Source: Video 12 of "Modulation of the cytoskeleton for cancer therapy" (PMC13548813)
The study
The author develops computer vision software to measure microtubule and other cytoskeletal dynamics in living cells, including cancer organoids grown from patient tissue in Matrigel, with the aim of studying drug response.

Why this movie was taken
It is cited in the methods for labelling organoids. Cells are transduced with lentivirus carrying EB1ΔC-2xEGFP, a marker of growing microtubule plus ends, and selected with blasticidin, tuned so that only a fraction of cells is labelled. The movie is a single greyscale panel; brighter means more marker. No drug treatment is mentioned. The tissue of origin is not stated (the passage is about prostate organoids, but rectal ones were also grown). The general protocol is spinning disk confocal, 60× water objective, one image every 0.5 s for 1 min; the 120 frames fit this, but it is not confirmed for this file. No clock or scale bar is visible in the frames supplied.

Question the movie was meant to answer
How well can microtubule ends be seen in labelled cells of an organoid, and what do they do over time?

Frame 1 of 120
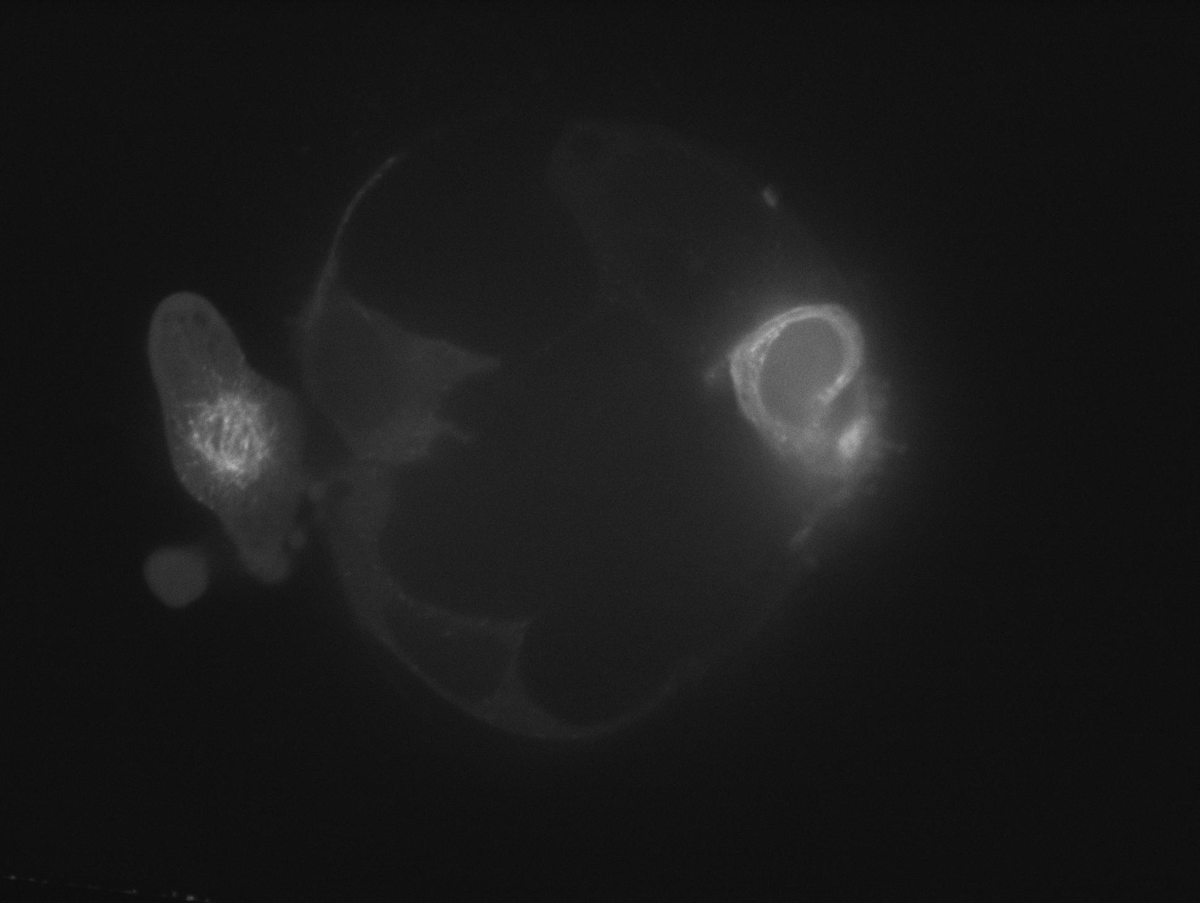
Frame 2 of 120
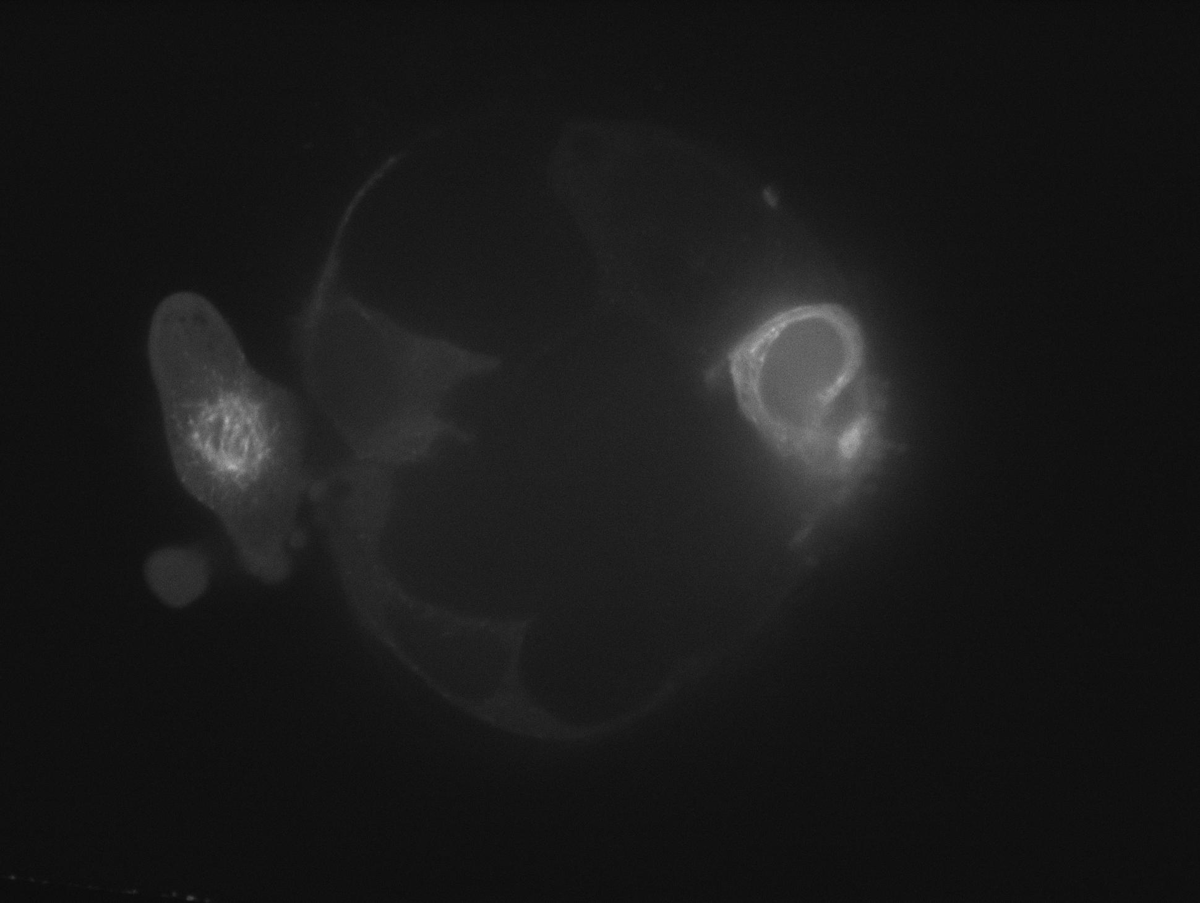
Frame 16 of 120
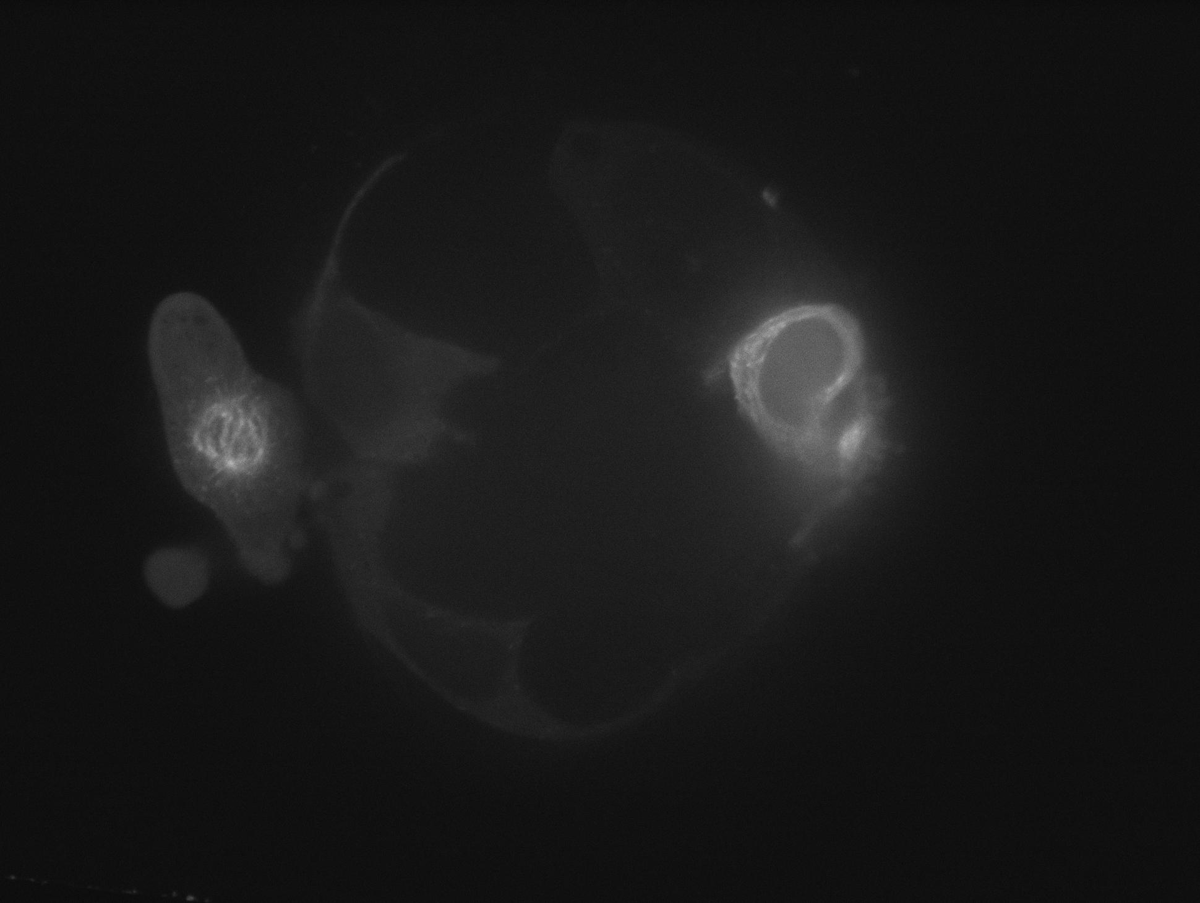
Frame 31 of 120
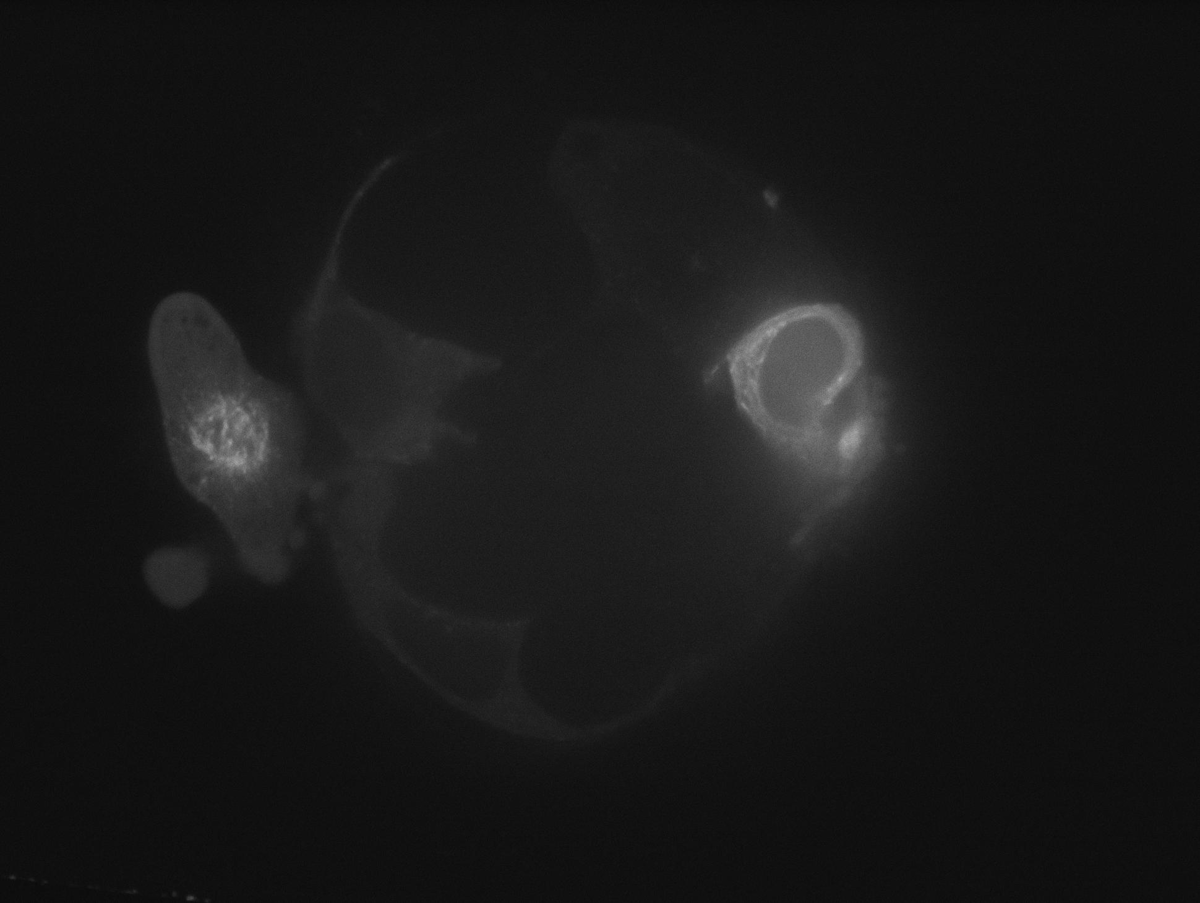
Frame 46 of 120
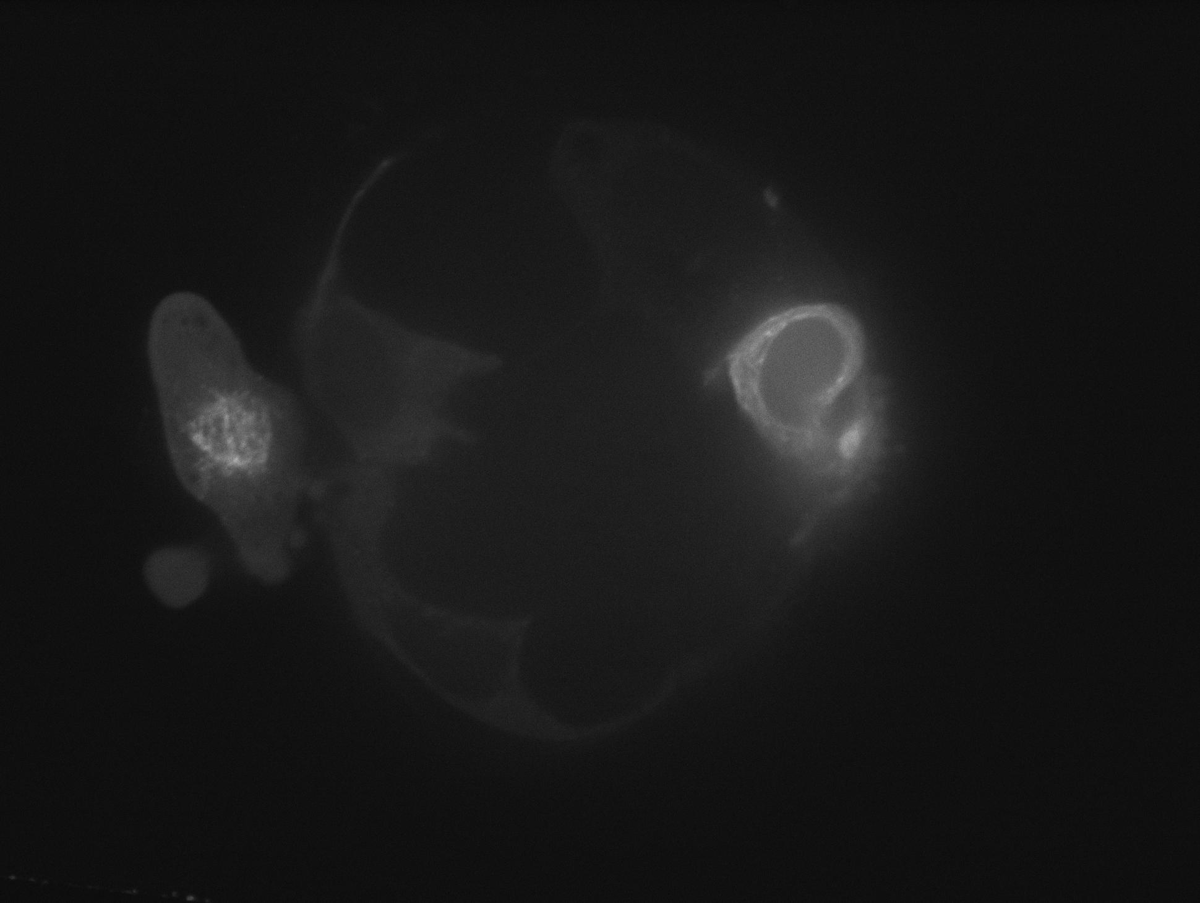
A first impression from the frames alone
A spindle-like array stands in a cell that has stayed elongated. Seen: bowed bundles fill an oval in mid-cell, no smooth nuclear compartment is visible, and short comets leave the oval almost only outward, while the cell stays long and narrow. Known: most epithelial cells round up for mitosis. Inference: the cell may be dividing without rounding, perhaps because matrix or its attachment confines it, which could affect spindle orientation and chromosome segregation. An interphase cage of microtubules over a hidden nucleus is the main alternative, so this is not yet evidence of mitosis.

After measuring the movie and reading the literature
A spindle-like array in one elongated organoid-attached cell
One long, narrow cell stuck to the outside of an organoid contains what is probably a cell-division spindle, although cells usually become round before they divide; one minute of film without a DNA marker cannot prove it.

The decisive tests cannot be run on this file: there is no DNA or centrosome marker, no second focal plane and no later time. One test that could be run, for two half-spindles facing each other, was not significant (p=0.19). The claim is therefore limited to 1 cell in 1 movie: a probable spindle in a cell that is still elongated.

Most animal cells round up before they divide. In this cell, a bright oval of microtubules about 96 by 84 px is present throughout (12 of 12 sampled averages), and the cell, with an aspect ratio of about 2.3, does not round during the movie. Drift, bleaching, saturation and repeated frames do not explain it.

Four measurements favour a spindle over an interphase cage. The oval has no dim centre, whereas an interphase nucleus in Video 5 is a clear hollow. No other nucleus is visible. Ends inside the oval share one axis and run both ways, 25 down and 18 up of 49. Outside, 85-96% of tracks run outward, a Fourier test agrees and reverses with time, and track density falls about twentyfold towards the arms. Artificial comets planted in the arms were recovered in 28 of 40 cases at near-typical brightness and 38 of 40 when bright, so typical comets are really scarce there. Bowed fibres converge on a bright lower spot in frames 13-19.

Several results speak against certainty. Dim planted comets were found in only 5 of 40. Quiet cytoplasm is not special to mitosis: 3 of 5 zones of the interphase cell are also near the noise floor. Ends leave the rim at many places and do not trace back to two poles. The oval is about nucleus-sized, so a cage seen tangentially, or prophase, remains possible. The outline could combine a round cell with a neighbour or blebs, although no internal boundary is seen. I put mitosis at about 0.75, and elongation lasting through mitosis much lower, because rounding could finish later. Confinement as a cause, and any consequence for division, are untested.

The source paper's text cites this movie only for labelling density. None of its figures or supplements could be opened. None of the 2 other organoid movies opened shows an elongated counterpart. Elongated division in collagen is established in PMC4872764, which I opened; it reports that its two cell lines divide round in Matrigel. What remains new is one probable exception. A DNA dye, z-stacks and an hour of imaging would decide.

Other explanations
1) Interphase cage over or under an intact nucleus, ~0.13. For: oval about the size of a nucleus; a tangential section hides a hollow; 3 of 5 zones of the interphase cell are also quiet; two poles not found. Against: planted comets would usually be seen in the arms; two-way axial traffic inside; no other nucleus visible.
2) Late G2/prophase perinuclear array, ~0.09. For: many exit points; texture changes from bowed oval to squarer clumps by frames 91-120. Against: bundles already cross the interior.
3) Round mitotic cell overlapping another elongated cell, or carrying large blebs, ~0.2 (compatible with mitosis, but would remove the elongation claim). For: mid-body bulges right, out of focus; lower end and nearby spheres look bleb-like. Against: no internal boundary in mean or band-pass image; a few moving tracks in the upper arm.
4) Multipolar or unfocused spindle, ~0.25 within mitosis; poles cannot be counted.
5) Drift, bleaching, compression or display artefact, <0.01.

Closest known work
PMC4872764 (opened by passages) is the nearest: >75% of HT1080 and >25% of MDA-MB-231 cells divide while elongated in 3D collagen (minimum aspect ratio >1.1), with normal progression; confinement suffices. Same: elongated mitosis in 3D. Differs: cell lines in collagen, whole divisions followed; they state that both lines in Matrigel all divide round. Left as new: 1 probable case at the outside of an organoid, presumably in Matrigel, with growing ends visible. Not opened, search abstracts only: PMC4696517 (MDCK in micropillars), PMC7887597 (mitotic elongation in collagen), PMC7423972 (rounding review), PMC5668257 (AKAP350 and EB1 in 3D epithelial cultures).

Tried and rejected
Rigid spindle rotation: fibre angle changed from about -1 to -30 degrees but angular cross-correlation summed to only ~6 degrees, so not claimed. Two-pole localisation by back-projection: weak, time-varying foci. Facing half-spindles: ends differ from the centre (p=0.009) but upper does not differ from lower (p=0.19), so not claimed. Quiet arms as sufficient proof of mitosis: rejected because 3 of 5 zones of an interphase cell are also quiet. My first interphase-nucleus profile in the bright cell was mis-centred; fluctuation maps and line profiles used instead. Far Fourier zone leaves the cell; not used.

